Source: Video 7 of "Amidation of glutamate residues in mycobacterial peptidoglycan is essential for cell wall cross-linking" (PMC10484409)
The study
The authors ask what amidation of D-glutamate in peptidoglycan precursors does in mycobacteria. The MurT-GatD enzyme complex carries out this amidation. They use CRISPR interference, switched on by anhydrotetracycline (ATc), to lower murT-gatD transcription in Mycobacterium smegmatis, and film live cells in a microfluidic device.

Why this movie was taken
The text groups movies S7 to S10 as the CRISPRi-MurT-GatD strain with CRISPRi switched on (ATc, 200 ng/ml in flowing 7H9 medium); movies S3 to S6 are the strain without ATc. The file has no descriptive caption, so this assignment rests on file order. Cells in this experiment were labelled in sequence with fluorescent D-amino acids, TADA then HADA, which mark peptidoglycan. The first frame is a grey transmitted-light image; whether fluorescence appears in this file is unsure. Images were taken every 10 min with a 100x objective; the printed clock runs from 00:00 to 24:00 (hours). Scale bar probably 5 µm, as in the figures.

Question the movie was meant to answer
How do the cells grow, elongate and divide over time under this treatment?

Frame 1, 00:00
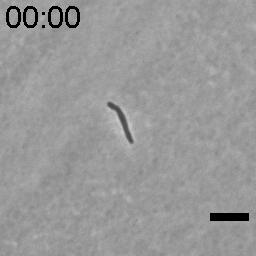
A single *Mycobacterium smegmatis* rod is the founder whose growth and division will be followed. Mycobacteria are known to insert new wall mainly near their poles, usually faster at the old pole, and to divide by building a septum that often splits abruptly, snapping the daughters into a V. The wall depends on peptidoglycan, a mesh of glycan strands cross-linked through short peptides. MurT-GatD amidates the D-glutamate in its lipid-linked precursor; in other bacteria this helps transpeptidases use the stem peptide for cross-linking, so losing it could weaken the wall or stall elongation and division. Here ATc should switch on CRISPRi against murT-gatD, if file order gives the right condition. Enzyme and amidated wall made earlier must still be diluted or turned over, so any effect would probably be delayed.

At present the cell looks intact: it is uniformly dense in transmitted light, smooth-sided and roughly 6 µm long if the bar is 5 µm, within the ordinary range for this species. It bends about a quarter of its length from one pole, but shows no clear constriction or bulge. The bend could be simple curvature or an off-centre division site; one frame cannot decide, nor reveal whether the cell is growing or how far knockdown has progressed.

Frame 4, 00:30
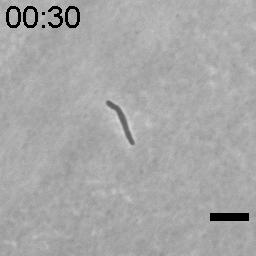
The founder is elongating, so its wall-building machinery is still working half an hour into the movie. It has lengthened by roughly a tenth, from about 6 to 6.5 µm if the bar is 5 µm. Both tips have moved outward while the bend has stayed nearly in place, which fits the polar wall insertion known in mycobacteria, although without a wall label the insertion sites are inferred. The gain is too small to say which pole is faster.

If sustained, this pace would double the cell in about three to four hours, close to ordinary *M. smegmatis* growth. Any knockdown has therefore not visibly limited elongation yet, probably because existing MurT-GatD and amidated precursors still suffice. The width is even and no constriction or bulge has appeared. The bend keeps its shape and has not snapped, so it still could be either curvature or a future division site. The slightly paler cell follows the brighter background and is not evidence of lost contents.

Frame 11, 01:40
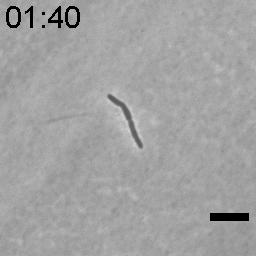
The founder has kept elongating and now seems to be preparing to divide. It has grown from about 6.5 to 8 µm in 70 minutes, still a doubling time of nearly four hours. Both arms beyond the bend have lengthened, consistent with insertion at both poles, though the longer arm's gain could include growth near the new division site.

A small notch with a slight sideways step became visible at about 01:30 and is clearer now, almost exactly at mid-cell. It is probably where a septum is forming or the wall is beginning to part, but transmitted light cannot show whether the cytoplasm is already divided. The earlier bend is therefore probably curvature rather than the future division site.

In mycobacteria the outer wall often holds daughters together until it fractures; no V-snap has occurred here. Elongation and division-site assembly evidently still proceed, so any MurT-GatD depletion has not visibly blocked either.

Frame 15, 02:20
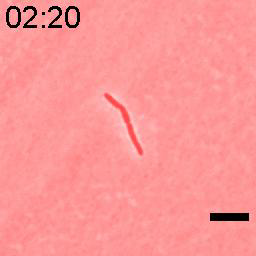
The founder is still elongating while its division site matures. It has grown from about 8 to 9 µm in 40 minutes, so the doubling time remains close to four hours. The distance from bend to notch has hardly changed, whereas the arm beyond the bend and the half beyond the notch have each gained roughly 0.4 µm. That fits growth at both tips and suggests little growth between bend and division site.

The mid-cell notch is now sharper, with a clearer sideways step between nearly equal halves, so the septum is probably complete or nearly so and the outer wall may have begun to part. The halves remain end to end without a V-snap.

The uniform tint covers cell and medium alike, so it is not evidence of wall labelling; it could come from dye in the medium or mark a treatment step. If it marks ATc arrival, the earlier growth preceded knockdown.

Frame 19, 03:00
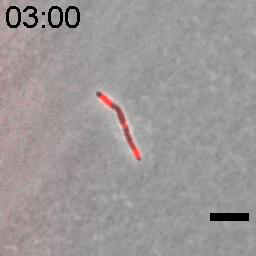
The founder's wall-building zones are now visible, because dye has washed out of the medium and left label in the cell. The dye is probably TADA, the first in the labelling sequence, so the earlier tint no longer suggests ATc arrival. Strong label lies near both ends and a weaker band marks the mid-cell notch, direct support for the polar and septal peptidoglycan synthesis inferred before.

The end beyond the bend keeps an unlabelled cap of roughly half a micrometre, too long to have grown since washout began. It is probably old, inert wall, with insertion just behind it. The labelled zones span about 1.5 to 2 µm, more than each end visibly gained during exposure, so some TADA was probably exchanged into existing wall, as mycobacterial L,D-transpeptidases are known to do; that may also explain the faint sidewall signal.

The cell has lengthened from about 9 to 10 µm without a V-snap or bulge, so knockdown still shows no obvious effect.

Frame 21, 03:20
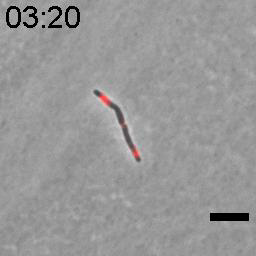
The founder is adding fresh, unlabelled wall at both ends, now that little TADA is left in the medium. It has lengthened by about 0.5 µm in 20 minutes. The dark cap on the bend-side end has grown from about 0.5 to 0.8 µm, and the opposite end, labelled almost to its tip before, now carries a dark cap of nearly 0.5 µm. This turns the label into a pulse-chase: labelled wall stays behind while newer wall lies between it and the tip, although an older, inert tip could still sit beyond the insertion zone. The bend-side cap therefore need not all be old wall, as I suggested earlier.

The sidewall signal has nearly vanished and the septal band is fainter. Bleaching, washout of unbound dye or enzymatic release of bound label could contribute, so sidewall exchange now has weaker support. The notch is sharper, but the halves have not snapped apart. Any knockdown has still not stopped polar growth.

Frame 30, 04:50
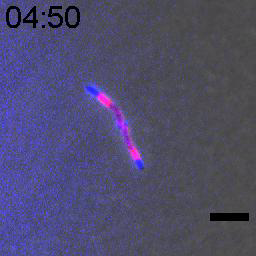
The founder is laying down a second generation of wall label, probably HADA, while its outer poles keep extending. The second dye filled the medium from 03:30 and has only just begun to wash out, so its signal marks about 80 minutes of synthesis. Strong HADA signal covers both caps beyond the TADA zones, and the caps have grown from about 0.8 to 1.7 µm on the bend-side end and from 0.5 to 1.3 µm on the other. The TADA zones have barely moved apart, so nearly all the new length came from their tip side and little from mid-cell.

HADA is also raised around the division site, probably septal or new-pole synthesis, and fainter along the sidewall. Dye still in the medium makes the weaker signal uncertain. TADA is again faintly visible along the sidewall, so its apparent loss at 03:20 was probably a display effect.

Length has risen by about 2.2 µm in 90 minutes, to roughly 13 µm. That is the same 1.5 µm per hour as since the start, so the poles have not slowed in absolute terms, although a longer cell at a fixed speed takes longer to double. No knockdown effect is evident. The halves remain aligned without a V-snap.

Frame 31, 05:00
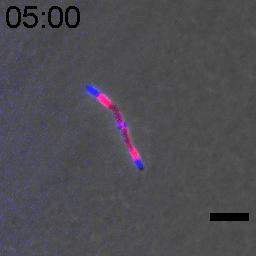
The founder's HADA pattern can now be read as wall label, because most of the free dye has washed out of the medium while strong signal stays at both outer poles and at the division site. HADA retained in this way is probably covalently built into peptidoglycan. Both polar caps were therefore active during the second pulse, beyond the TADA zones, which have not moved.

The mid-cell signal has sharpened into a short band with brighter spots at the two edges of the cell, beside the notch. This fits a septal ring or two young poles seen edge-on, and it strengthens the case for wall synthesis there. The faint sidewall HADA has mostly gone, so much of it was probably unbound dye or glow.

The pole farther from the bend now shows a small dark tip beyond its HADA. It could be fresh unlabelled wall or an inert tip previously hidden by glow. Any length gain in these 10 minutes is too small to measure, and the halves remain joined without a V-snap.

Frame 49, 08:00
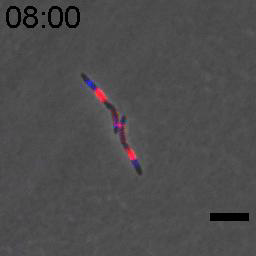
The founder has divided into two sisters, and growth has shifted from the outer poles to the new ones while slowing overall. A new pole projects from each sister past the division site, so the two ends lie side by side. They were already side by side by about 06:00, overlapping by a little over 1 µm, and the overlap has roughly doubled since, to about 2–2.4 µm, as both new poles kept extending. No V-snap occurred; the sisters stay in contact where HADA remains, perhaps held by wall material or adhesion. The bright mid-cell spots at 05:00 were therefore probably emerging new poles rather than a septal ring.

All four poles have added unlabelled wall beyond or around the HADA. The outer poles extended only about 0.7 µm on the bend side and 0.4 µm on the other in three hours, compared with 0.7–0.9 µm each in the preceding 90 minutes, a roughly threefold or greater slowing. New-pole growth makes up part of this, yet the pair's combined area now doubles in about 6 hours before 06:30 and about 10 hours after it, against about 4 hours early on. That could reflect falling MurT-GatD and amidated precursor, though labelling stress or light damage are alternatives. Neither sister shows a new constriction, and neither bulges or lyses, so the wall still holds.

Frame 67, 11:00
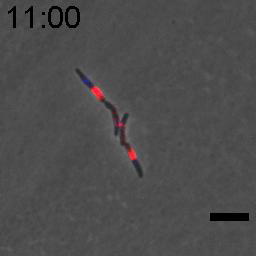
The sisters are still alive and elongating, but only slowly. In three hours the bend-side outer pole gained about 0.4 µm beyond its TADA zone and the opposite one roughly 0.3 µm, while the new poles together slid past each other by a further 0.5–0.7 µm. Combined area rose by roughly a tenth, a doubling time of about 15 hours against about four early on. Sustained slowing at the outer poles without a matching gain at the new ones means that a simple shift of growth cannot explain it, and it fits depletion of amidated precursor, though light or labelling stress remains possible.

The sister farther from the founder's bend has developed a sharp sideways kink near mid-cell. It resembles the founder's notch, so it may be a second-round division site, but buckling is possible while the sisters remain attached. The new poles now splay apart around that contact.

HADA has faded to less than half its 08:00 strength while TADA stays bright, probably more bleaching than wall turnover. Neither sister bulges or lyses.

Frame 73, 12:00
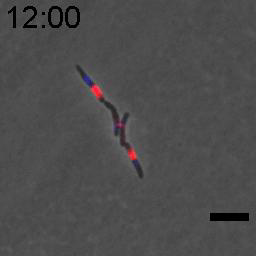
Growth of both sisters remains slow but has not stopped. Each outer pole gained about 0.1 µm beyond its TADA zone in this hour, the same pace as over the preceding three hours, and the pair's combined area still doubles in somewhat under 20 hours. At the founder's early pace each sister would have gained well over 1 µm. The bend-side TADA zone also moved outward by about 0.2 µm, so part of that pole's displacement comes from straightening or reorientation of the sister, or a little insertion nearer the contact, rather than from its tip.

A low rate sustained at several poles fits a continuing shortage of amidated precursor for cross-linking. Light or labelling stress alone is a weaker explanation: a companion lineage without ATc (by file order), imaged the same way and given both dyes on a similar schedule, has grown nearly sevenfold in area by this time, against threefold here.

The kinked sister shows no clear further progress toward division, while the bend-side sister now narrows at a small step just inside its TADA zone, possibly a division site of its own. Both remain dense and free of bulges, so growth has suffered before wall integrity. HADA flickers up on the bend-side pole but stays faint on the other, so its overall fading since 08:00 stands.

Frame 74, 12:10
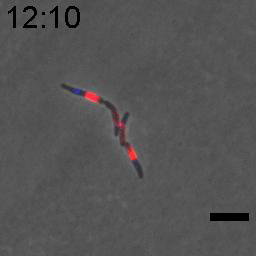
The bend-side sister has probably begun separating into two cells of its own. Within 10 minutes its outer half swung through roughly 30–35°, carrying the pole, HADA and TADA zones together and moving the tip about 3 µm. The hinge is the small step just inside the TADA zone, near mid-cell, about 6 µm from the outer pole and 5 µm from the new pole. The rest of this sister and the whole kinked sister stayed put, so the pair did not simply rotate.

A sudden pivot there fits the mycobacterial V-snap, when the outer wall fractures around a finished septum. Medium flow or lost surface adhesion bending a weak point could look similar, since the halves remain in contact and septum and cytoplasm are unseen.

The interval is too short to measure growth of the outer half. If this is separation, the septum may have been built before growth slowed, but slow wall synthesis during the past hours could also have completed it. The bend-side sister seems to have been further along toward division than the kinked one.

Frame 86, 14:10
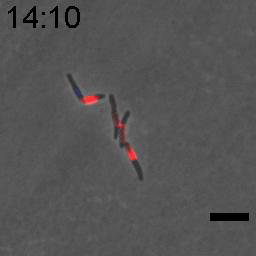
The bend-side sister has now divided into two cells. By 12:20 a clear gap had opened at the hinge, confirming that the 12:10 pivot was the start of separation, and the inner daughter had straightened. Its curve was therefore probably strain imposed by the connection. Division can still finish although elongation is slow, perhaps using a septum built earlier.

By 12:40 the outer daughter had itself bent abruptly, by about 40°, reaching 70–75° off straight by 13:10 and then holding still. The kink lies near mid-cell, at the outer edge of the TADA zone, where older wall meets wall made later. A V-snap at another septum is plausible, but its halves remain joined, so a mechanically weak junction could also explain it.

Growth remains slow: the two overlapping new poles gained about 0.2 and 0.4 µm in two hours, and the kinked sister's outer pole about 0.25 µm. That sister's step persists, without resolved separation. HADA has faded, but no cell bulges or lyses.

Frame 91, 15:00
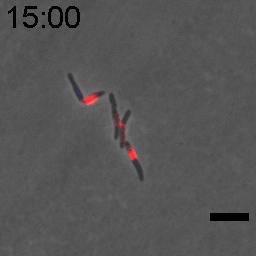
The outer daughter is folding further at its mid-cell joint, while growth in the family stays slow. Its inner arm, carrying the TADA zone, swung by another 10° or so between 14:10 and 14:30 and then crept a few degrees more, so the kink is now roughly 90° off straight. The stepwise motion of a straight arm around a point resembles a division hinge, perhaps with the outer wall tearing on one side of a septum. Because the arms remain joined, a weakened old-to-new wall junction yielding to flow or turgor still fits.

The inner daughter's pole beside the recent separation has advanced by about 0.2 µm in 50 minutes, close to the measurement limit; this is probably slow growth. The kinked sister's outer pole has not measurably extended. At its step, the two ends lie partly side by side, as at the founder's division, so separation is probably under way, though unresolved. No cell bulges or visibly loses density.

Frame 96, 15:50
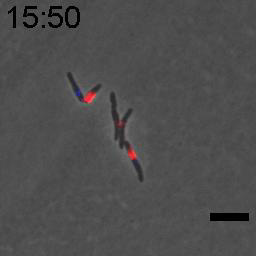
The outer daughter has folded another step at its joint, most likely because more of the outer wall has torn around a septum. The fold crept only slightly until 15:40, then within 10 minutes the TADA-bearing arm swung roughly 15°, to about 115° off straight. Both arms stayed straight, and the neighbours did not pivot. Repeated pauses and jumps, now past a right angle, strengthen the case for division over simple bending; in *M. smegmatis*, mechanical fracture is known to drive fast daughter separation, with the snap completed within about 20 ms and the daughters left hinged as a V (PMC4999543). Opening over hours is much slower than that. The arms still touch, so a weak, kinked wall remains possible.

HADA, visible again in the other arm, lies about 1 µm from the joint. The joint therefore falls near wall made between the two pulses, not at a boundary with HADA-labelled wall.

The inner daughter now shows a slight narrowing and step about 2 µm from its free pole, possibly another division site. Elongation elsewhere is slow: the inner daughter's free pole gained under 0.1 µm and the overlapping new poles perhaps 0.1–0.3 µm. The kinked sister's step is unchanged, and no cell bulges or lyses. Separation thus continues while growth remains slow.

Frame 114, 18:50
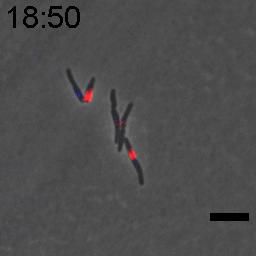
All the cells are still building wall at their poles, at a low and fairly steady rate. Over three hours most readable ends advanced by about 0.4–0.5 µm, and the overlapping pole angled away from the inner daughter by perhaps 0.7 µm. Combined area rose by roughly 12%, a doubling time of about 17 hours. The kinked sister's outer pole moved away from a stationary TADA zone, which supports tip insertion. Residual MurT-GatD or some use of unamidated precursor could sustain this; light or labelling stress could add to the slowing.

At that sister's step, the outer half's inner end has also advanced, sliding alongside its neighbour. It behaves like a growing new pole, making division there very likely. The inner daughter's step has stayed in place on the wall while its free pole grew away from it, which fits a fixed septum or junction rather than a passing bend.

The outer daughter's joint paused, then folded another 20° between about 16:50 and 18:20, to roughly 135° off straight. Both arms lengthened at their free ends, so they are probably separate cells still tethered by outer wall. No cell lyses or clearly bulges.

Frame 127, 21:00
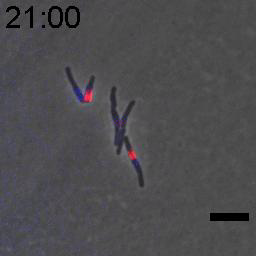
The five cells keep adding wall slowly at their poles, with no further separation. In 130 minutes the readable ends advance by about 0.2–0.4 µm, most clearly the overlapping poles of the central pair and the inner daughter's free pole. The TADA zones in the outer daughter's arm and in the kinked sister's outer half stay put, so these gains lie toward the tips. Combined area rises by perhaps 7–8%, similar to the preceding three hours and far below the founder's early pace. This looks like a low steady rate rather than progressive arrest, perhaps sustained by residual MurT-GatD or poor use of unamidated precursor; chronic light or labelling stress could also slow growth.

The outer daughter's two halves hold their angle and still touch, so the tether between them has not visibly torn further. The inner daughter's step persists without a pivot. HADA appears stronger, but the background rises with it, and companion lineages show the same rise at the same clock time, so a trace of dye in the medium or a change in that channel is more likely than new labelling of these walls. No cell lyses or clearly bulges.

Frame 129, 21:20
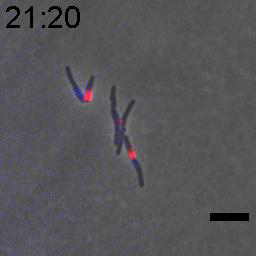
The inner daughter's joint stands out more sharply for a moment, but it is not newly formed. A narrow pale line now crosses the cell about 2.9 µm from its free pole, at the step that has marked this wall since about 15:50. Over those hours the free pole has grown away from the step, which itself has stayed fixed on the wall. The segments remain nearly in line, without a gap or pivot, and the free pole has moved outward by only about 0.1–0.15 µm in 20 minutes, little more than its recent slow growth.

A persistent, fixed step with a slight narrowing fits a septum, or an old junction, still held inside an intact outer wall. The site lies nearer the free pole than the opposite one, so a division here would be unequal. The line itself could be the first parting of the wall or a slight change of focus, and one time point cannot decide.

The other cells show no measurable growth or hinge movement. If the step is a septum, slow wall synthesis under presumed knockdown can still support septation, although the septum may have begun earlier.

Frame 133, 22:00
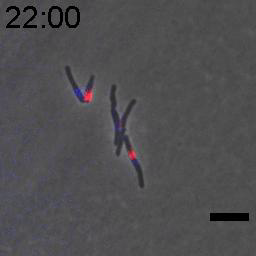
The inner daughter has not gone on to separate. The pale line has faded and the dark rod again looks nearly continuous across the joint, leaving the long-standing shallow bend and small step. The segments neither pivot nor open a gap, so the line at 21:20 was probably a passing change of focus at that step. A septum still held inside an intact outer wall would look much the same.

Elsewhere the family continues its slow elongation. The clearest gains, about 0.1–0.2 µm in 40 minutes, are at the free ends of the central cells and are barely measurable, but they fit the earlier low rate. The outer daughter's halves hold their angle, and the strong TADA zones stay in place. HADA only fluctuates. The cells remain dense without lysis or clear bulging, so any shortage of amidated precursor still appears as slow growth rather than wall failure.

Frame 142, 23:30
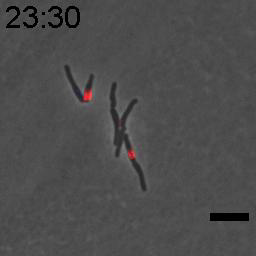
The family keeps elongating at the same low rate, with no new separation and no collapse of the wall. In 90 minutes the readable free ends advance by about 0.1–0.25 µm, most clearly in the central pair, so slow polar synthesis is sustained. The kinked sister's outer pole moves furthest, about 0.6 µm, while its TADA zone stays nearly in place. Roughly half of that came in the first 30 minutes as the terminal segment swung slightly outward, so bending beyond the TADA zone probably adds to tip growth there.

The inner daughter's step is sharper again, and its free pole now lies about 3.2 µm away from it, but there is no pivot or gap, so a held septum and an old junction remain equally possible. The kinked sister's inner half also shows a small sideways step near its own mid-cell, where it crosses the inner daughter; it may be a further division site, but the overlap hides it. The outer daughter's halves keep their angle and contact.

HADA almost disappears by 23:20, but the background that had risen in that channel fades with it, so this is not evidence of wall turnover. Continued slow growth without lysis fits partial limitation of precursor amidation, though some light or labelling stress cannot be excluded.

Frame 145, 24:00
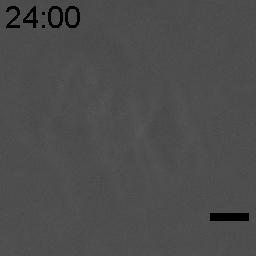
The family's state can no longer be read: from 23:40 every cell and both wall labels vanish together, leaving only broad, faint shadows, because the microscope lost focus. Two companion lineages, also with ATc by file order, go out of focus in the same way at the end of recording, and these cells blurred briefly at 14:20 and came back unharmed. This is therefore not evidence of lysis. Growth, separation and survival over the last half hour are unknown.

The last reliable state is 23:30: about five dense cells, elongating slowly, without visible lysis or clear bulging. The founder's early doubling time of about four hours had lengthened to between 15 and 20, while some separations still finished. That fits delayed, partial limitation of cross-linking by a shortage of amidated precursor. Light or labelling stress alone is unlikely to explain it: two companion lineages without ATc, by file order, were given both dyes on a similar schedule and filmed as long, yet kept doubling about every three to four and a half hours and ended as crowded microcolonies. One other companion with ATc slowed much as this family did, and another slowed less evenly. Depletion itself was not measured here.

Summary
*M. smegmatis* lengthens mainly by adding peptidoglycan near its poles and multiplies by building septa and then breaking the outer wall. The single founder grew from about 6 µm at 00:00 to 10.4 µm at 03:00, a doubling time near four hours, and kept the same speed, about 1.5 µm per hour, until about 05:00. Strong TADA (03:00) followed by HADA (04:50) near both ends showed that both poles were active: older TADA-marked wall stayed in place while newer wall formed beyond it. The founder's daughters were visible by about 06:00 as overlapping new poles.

Growth then slowed gradually. The doubling time of the family's area was about 6 hours from 05:00 to 06:30, about 10 hours until 08:00, and 15 to 20 hours from then on, a low rate that continued without a stall. Second-round separation continued nonetheless. The bend-side sister split at 12:10–12:20, its outer daughter folded into two tethered arms from 12:40 to 18:20, and the kinked sister had very likely divided by 18:50. About five dense cells remained at 23:30, without lysis or clear bulging. Focus was lost from 23:40.

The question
The movie answers the question for this lineage. Cells first elongate at a near-normal rate from both poles (00:00 to 05:00), slow progressively (05:00 to 08:00), and then keep growing at about a quarter of the early relative rate (08:00 to 23:30). Division continues: about 06:00 shows the first, 12:20 a clear separation, and 18:50 the resulting family of about five, some assigned from kinks and overlapping ends.

The movie does not by itself show why growth slows, because knockdown was not measured and the ATc assignment rests on file order. The companion movies narrow the choice. Two lineages assigned to no ATc, filmed as long and given both dyes on a similar schedule, kept doubling about every three to four and a half hours and formed crowded microcolonies; two others assigned to ATc slowed strongly after the labelling period, as here, though one less evenly. Dye or light alone is therefore an unlikely cause, and delayed depletion of amidated precursor fits best. In BCG, depleting the same enzymes also reduces growth and causes wall defects without complete loss of viability (PMC11132681). The 24:00 frame says nothing about survival.

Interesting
1. The outer daughter's halves are only about 4.4 and 3.1 µm at 18:50, shorter than the 6 µm founder, while the other cells are about 6–7 µm. The inner daughter also carries a fixed step nearer one pole from about 15:50 that never opens. Division may continue from septa placed before elongation slowed. I am fairly sure of the lengths and unsure of the cause. Tracking FtsZ or Wag31 and birth lengths with and without ATc would test it.

2. Separation took different forms: the founder's daughters slid past each other, one sister pivoted within 10 minutes, and another joint folded stepwise over more than five hours. Untreated *M. smegmatis* daughters are known to snap apart within milliseconds, either into a V or staying straight (PMC4999543), so a stepwise opening over hours stands out. Altered wall cross-linking or hydrolysis might change how the outer wall fractures, but flow, adhesion or normal variation could too. I am confident of the motions only. A membrane dye, RipA depletion and varied flow would help.

3. TADA zones stayed in place and clearly bounded for about 20 hours, though they dimmed and narrowed somewhat, suggesting little turnover of old wall. I am moderately sure, because bleaching and display scaling vary. Fixed-exposure quantification in L,D-transpeptidase mutants and both ATc conditions would test this.

